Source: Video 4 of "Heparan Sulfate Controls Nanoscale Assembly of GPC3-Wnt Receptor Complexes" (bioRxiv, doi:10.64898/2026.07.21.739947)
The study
The authors examine how glypican-3 (GPC3), a lipid-anchored cell-surface protein carrying heparan sulfate sugar chains, is arranged and moves on cultured human liver cancer cells, and how this relates to Wnt3a signalling.

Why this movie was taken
It belongs to the single-molecule tracking experiments. Hep3B-SC22 cells (Hep3B with GPC3 knocked out) were made to express EGFP-GPC3, which shows the overall GPC3 distribution in the 488 channel. Sparse GPC3 molecules were also labelled with the anti-GPC3 antibody YP7 carrying the far-red dye ATTO647 (200 pM in the legend; Methods describe a 12 pM Fab labelled with ATTO647N), seen in the 647 channel. Imaging was by HILO (thin inclined-beam) microscopy, one focal plane, 20 ms between frames, 1,200 frames, about 24 s; the file seems to hold only about 400 distinct frames. One panel, no clock, scale bar 2 µm. The frames look cyan with paler spots; which channel each part shows is not labelled.

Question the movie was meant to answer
How do GPC3 molecules behave over time at the cell surface, and does this depend on the local amount of EGFP-GPC3?

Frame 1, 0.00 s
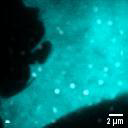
GPC3 sits in the outer leaflet of the liver cancer cell's plasma membrane, held by a lipid (GPI) anchor, while its protein core and heparan sulfate chains face outward, where they can bind ligands such as Wnt. With no transmembrane segment or cytoplasmic tail, it should diffuse laterally unless crowding, membrane domains, binding partners or endocytic structures hold it back. In other cells, mobile GPI-anchored proteins diffuse at roughly 0.4–0.9 µm²/s (PMC5691105), or 0.2–0.3 µm in 20 ms, so this frame rate can separate mobile from confined molecules. The experiment asks whether sparse, YP7-labelled GPC3 moves differently where EGFP-GPC3 is abundant.

EGFP-GPC3 probably accounts for the continuous signal across the cell up to its scalloped margin, including a thin protrusion in the notch. The signal strengthens toward the cell interior, through either denser GPC3 or thicker cell and overlapping membrane within the inclined beam. Compact, paler spots stud this layer, some much brighter than others. They add a component that the EGFP layer lacks, so most should be YP7-labelled GPC3, singly or in small groups, on the surface or in endocytic vesicles. A few faint spots lie on cell-free glass, probably stuck or drifting antibody, so not every spot is necessarily GPC3 on the cell. One frame cannot yet show which are mobile.

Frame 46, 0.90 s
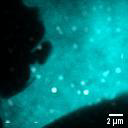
GPC3 appears to occupy at least two mobility states on this membrane. The three brightest spots near the cell's lower edge probably report molecules or clusters that are held: one stays in place, another drifts only about 0.4 µm in 0.9 s. A freely diffusing GPI-anchored protein at about 1 µm²/s would typically cover nearly 2 µm in that time. Many fainter spots elsewhere change position or come and go, fitting faster diffusion, though their identities cannot be followed securely.

The third bright spot holds its place until 0.76 s, then leaves only a faint spot there at 0.90 s. Bleaching or blinking, cluster loss, or release of the molecule could each explain this; neighbouring spots do not prove escape. A fainter spot has also lingered within about 1 µm of the stationary one since roughly 0.3 s.

The EGFP-GPC3 layer and cell margin barely change, so cell movement does not explain this. The slow spots lie outside the brightest EGFP-GPC3 region, so overall abundance alone does not obviously predict slowing.

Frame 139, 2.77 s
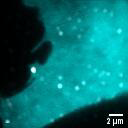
Some GPC3 stays held for seconds here, while other slow spots migrate a short way, so the slow state is probably a mix. The brightest drifting spot moves about 1 µm inward in 1.9 s. That equals slow diffusion near 0.1 µm²/s, but its mostly consistent direction also allows vesicle transport. Another slow spot drifts about 0.7 µm toward the lower cell margin and fades there.

The stationary bright spot holds until 2.15 s, is dimmer at 2.45 s and gone at 2.77 s, without moving. Loss in stages suggests several dyes bleaching or a cluster coming apart. Its companion lingers within about 0.3 µm throughout. A neighbouring site fades, then shows a spot again by 2.45 s, fitting blinking or a returning molecule.

At the margin by the notch, a fixed spot brightens, probably by gathering labelled GPC3 or by entering focus. Two nearby spots in EGFP-GPC3-poor membrane also stay put, so dense GPC3 is not required for holding.

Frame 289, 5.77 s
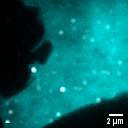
Several membrane sites keep holding GPC3, and the clearest apparent vacancy is short enough to be dye blinking rather than turnover. The bright lower-central spot dims at 3.5 s, is almost dark for about 0.3 s, and is lit again within roughly 0.3 µm by 3.84 s. It then flickers from moment to moment, wanders about 0.5 µm and is at its brightest near 5.8 s. A new arrival at the same place is possible but not needed. Its companion holds until about 4.2 s, then disappears.

The nearby slow pair stays put until about 4.8 s; one member then shifts, and only a dim smear remains by 5.77 s, consistent with release or bleaching.

A spot in EGFP-GPC3-poor membrane stays within about 0.1 µm throughout, and a site in richer membrane repeatedly shows a spot, so holding occurs at both densities. The second spot in the poor membrane vanishes in place at about 3.2 s. The notch-margin spot stays fixed but dims slightly after about 3.6 s, so it is not steadily accumulating GPC3. Two lower-margin sites brighten, probably through gain of labelled GPC3 or better focus.

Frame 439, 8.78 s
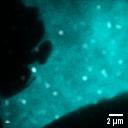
GPC3 is held in both EGFP-GPC3-poor and EGFP-GPC3-rich membrane, which further weakens local abundance as a simple predictor of slowing. The spot in poor membrane still has not moved measurably. In rich membrane, one site shows a spot within about 0.4 µm across all 3 s. Its shape keeps changing, consistent with jiggling in a confined area or two neighbouring molecules. Another rich site is occupied nearly as often.

The lower-central trap is empty after about 6 s and stays empty, through release or bleaching. About 3.5 µm away, a dim site brightens and then holds within roughly 0.5 µm, but nothing shows the same molecule moved there.

Near the cell's left margin, a spot visible from about 6.3 s moves toward the edge until 7.9 s, then back, and can be followed without a break. Its squared displacement grows in proportion to time up to half a second, at roughly 0.15–0.2 µm²/s, so it is diffusing slowly rather than being transported or trapped. A faint spot shifts outward along the thin protrusion, probably GPC3 on its membrane.

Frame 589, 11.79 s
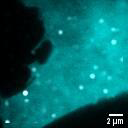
GPC3 can be held firmly even where EGFP-GPC3 is densest. A spot there brightens between 8.78 and 9.28 s, then stays within about 0.1 µm until 11.79 s, far too still for free diffusion. The spot in EGFP-GPC3-poor membrane is equally fixed. It dims at 10.29–10.79 s and recovers in place, which fits fluctuating dye emission or changing occupancy better than permanent bleaching.

Near the left margin, the spot makes an excursion of about 1.1 µm by 9.9 s and comes back, ending only about 0.4 µm from its start. The return alone does not mean confinement: its squared displacement still grows almost in proportion to time up to 1 s, so slow diffusion, near 0.13 µm²/s, remains the better reading. A second spot flickers into view about 1.2 µm away from 11.2 s and flashes very brightly for only about 0.1 s near 11.76 s. So short a flash is more likely dye flicker or a focus change than a stable multi-labelled cluster or antibody aggregate.

On the thin protrusion, the spot moves about 0.6 µm outward by 9.78 s and then lingers near the tip, as if GPC3 were retained there.

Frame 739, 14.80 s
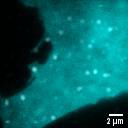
Several sites keep GPC3 in place while the signal there rises and falls, so a change in brightness need not mean that the molecule has left. One spot near the lower-central membrane flickers within about 0.1 µm: it is very bright at 12.3 s, faint around 12.8–13.2 s and very bright again by 13.29 s. Since it was as bright before as after, blinking of one or a few dyes explains this most simply, without an added molecule. By 14.80 s it has shifted about 0.3 µm. The spot in EGFP-GPC3-poor membrane remains fixed but dims late.

Near the left margin, the two spots draw together and look like one until about 13.7 s. The signal then becomes elongated, splits into two spots about 0.9 µm apart at 14.56 s and merges again. Two independent slow diffusers would typically separate by almost 2 µm in this time, so they may share a confining zone, though chance or replacement by another molecule cannot be excluded. In dense membrane, one spot jiggles within about 0.6 µm while a bright neighbour disappears.

The protrusion spot moves back inward by up to 0.8 µm before 13.3 s, then partly outward again, so it was not retained at the tip. A second spot appears at the base by 13.79 s and lingers.

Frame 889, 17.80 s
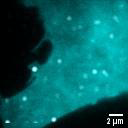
GPC3 can seem to leave a site and return when it is probably only blinking there. The bright lower-central spot fades to a faint glow from about 14.8 s, flashes briefly near 15.9, 16.6 and 17.2 s, and is steadily bright within about 0.1 µm of the same place from about 17.6 s. Repeated flashes at one point fit a held molecule with long dark states better than an empty trap, though repeat visits remain possible. A neighbouring site almost goes dark around 16.8 s, but only for a fraction of a second. At the lower margin, a fixed spot also flickers without leaving.

Holding and movement coexist in EGFP-GPC3-rich membrane: one spot inside it stays within about 0.1 µm for 1.5 s, while another shifts roughly 1.2 µm in about 1.6 s. A further fixed spot at the region's border glows steadily, without the flicker of the others, and much of its light is EGFP. It is therefore probably a local accumulation of GPC3 rather than a single labelled molecule. In poor membrane, one fixed spot persists and another vanishes in place at about 16.1 s.

The left-margin signal wanders within about 0.8 µm and appears as two spots up to 1.3 µm apart around 16.2 s, so it is a pair that overlaps at times rather than a stable cluster. The outer protrusion spot is gone by 15.80 s and the one at the base fades to a faint smear, so neither was durably held.

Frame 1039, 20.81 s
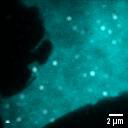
The cell is holding GPC3 at particular membrane sites without locking all of it rigidly in place. The bright lower-central spot stays visible throughout but creeps about 0.4 µm toward a neighbour that stays within roughly 0.3 µm. Cell movement would shift both, so the first is probably loosely confined or bound to something that itself moves. The neighbour nearly vanishes at 18.31 s, brightens by 19.81 s and dims again in place, fitting blinking or changing occupancy.

On the other side of the bright spot, a site fades by 19.31 s, then shows bright bursts within about 0.2 µm until 20.2 s and a last short one near 20.5 s, which fits dye flicker or brief revisits.

Near the notch, a spot moves about 1 µm toward the cell edge by 18.8 s, then stays within about 0.6 µm. Over these 3 s its squared displacement climbs as for slow diffusion near 0.1 µm²/s but levels off after about half a second. GPC3 is therefore probably free to diffuse slowly within a patch about 0.5 µm in radius, without needing a switch of state.

Fixed spots persist in EGFP-GPC3-poor membrane and in richer membrane, while a bright one inside the rich region dims strongly in place by 19.31 s. Local abundance still does not predict holding.

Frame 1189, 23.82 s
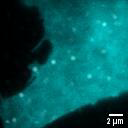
To the end of the recording, GPC3 shows different degrees of holding within one membrane, from rigid to loose. At the EGFP-GPC3-rich region's border, the steady spot stays within about 0.1 µm and does not dim while the layer around it slowly bleaches, as expected of an accumulation of many GPC3 molecules rather than one. A bright neighbour inside that region shifts about 0.4 µm between 21.31 and 21.81 s, then lingers. The notch-margin spot also stays nearly fixed.

The spot just inside the notch drifts about 0.6 µm inward, then steps about 0.7 µm back toward the edge, which supports confinement to a patch slightly wider than before.

Other bound signals end abruptly: the bright spot in poor membrane vanishes in place at about 20.9 s, and one at the lower margin by 22.32 s. Bleaching, blinking or release could explain both. The bright lower-central spot goes out where it stood at about 21.5 s. Its neighbour, though dim, stays visible throughout, then brightens and shifts by about 0.4 µm at 22.3 s, so the spot seen there afterwards is most likely that neighbour.

Holding still occurs in both rich and poor membrane, so local abundance alone does not explain it.

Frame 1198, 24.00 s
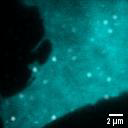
GPC3 remains held at several membrane sites even as their signals change within tens of milliseconds. The notch-margin spot stays within about 0.1 µm over 0.18 s, whereas free diffusion at 1 µm²/s would typically cover about 0.85 µm. A lower-margin site goes from faint to bright in place within 60 ms, and another margin spot emerges and stays. Changes this abrupt fit dye flicker, or a fast, smeared molecule becoming visible as it stops, better than gradual accumulation.

Other GPC3 signals are looser: the spot just inside the notch moves about 0.4 µm toward the edge, and a bright one in EGFP-GPC3-rich membrane shifts about 0.35 µm. Near the latter, a dim site brightens in place.

Below the notch, a faint signal briefly becomes a bright, elongated spot, then a dimmer, rounder one. Two close molecules, or one moving during the exposure, could produce this; the change is too brief to show clustering.

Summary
GPC3's lipid anchor should let it diffuse freely in the outer leaflet of the plasma membrane, but in this liver cancer cell a visible fraction is held back. By 0.90 s some spots stay put or creep while fainter ones come and go, as expected of faster molecules. Some held spots last a long time: one in EGFP-GPC3-poor membrane stays within about 0.1 µm from 0.00 s until it vanishes at about 16.1 s, and one at the notch margin stays within about 0.15 µm over short times and drifts only 0.2 µm to 24.00 s. Other GPI-anchored proteins also pause, typically for a few seconds (PMC5691105). Some spots are slow but not fixed: one near the left margin diffuses at about 0.15 µm²/s (6.3–11.7 s) before a second spot joins it, and one inside the notch diffuses at about 0.1 µm²/s within a patch roughly 0.5 µm in radius. Several lower-central sites go dim and are lit again (3.5–3.8 s, 14.8–17.6 s); the short gaps and repeated flashes in place favour blinking. Of two spots on the thin protrusion, the outer is gone by 15.80 s and the other fades. The cell margin barely moves, so cell movement does not explain these differences. The EGFP-GPC3 layer dims by about a quarter, most likely by bleaching rather than loss of protein.

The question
The movie answers this partly. GPC3 molecules, or small groups of them, behave in several ways: fixed for seconds, loosely confined, slowly diffusing, or too brief to follow. A spot in EGFP-GPC3-poor membrane is fixed for 16 s, and one where EGFP-GPC3 is densest is fixed from 9.0 to 12.0 s, so holding occurs at both densities. Across all spots that could be followed, those in the dimmest and brightest thirds of the EGFP layer stay trackable equally long (median 0.28 s in each) and are held within 0.1 µm about equally often (53% and 43% of 0.4 s stretches, a gap well within the uncertainty). Local EGFP-GPC3 therefore shows no detectable effect here, but a moderate one could be missed in a single cell. Fast molecules blur or are lost, bleaching cuts stays short, and EGFP brightness also depends on membrane thickness. Tracks from many cells, sorted by local density, are needed.

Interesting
First, at the rich region's border a spot lies within about 0.2 µm of one place throughout the movie. It glows steadily, does not flicker or bleach like the YP7 spots, and much of its light is EGFP. It is therefore probably a lasting accumulation of GPC3, for example in a coated pit, caveola, membrane fold or vesicle, rather than one trapped molecule. I am confident of the position and steadiness but not of the cause. Imaging clathrin or caveolin alongside, and releasing surface GPC3 with phospholipase C, would test it.

Second, sites that go dark are lit again in place. Recapture would imply traps that outlast their occupants, but flicker within tens of milliseconds makes dye blinking more likely. Two-colour Fab labelling would show whether different molecules visit the same site, and a dye that blinks less would help.

Third, a faint spot moves outward along the thin protrusion, back inward by up to 0.8 µm, and partly out again (7.3–15.6 s). GPC3 may diffuse back and forth along protrusions, which could matter if they present Wnt. Confidence is low, from one dim spot. Tracking many protrusions with and without Wnt3a would test it.

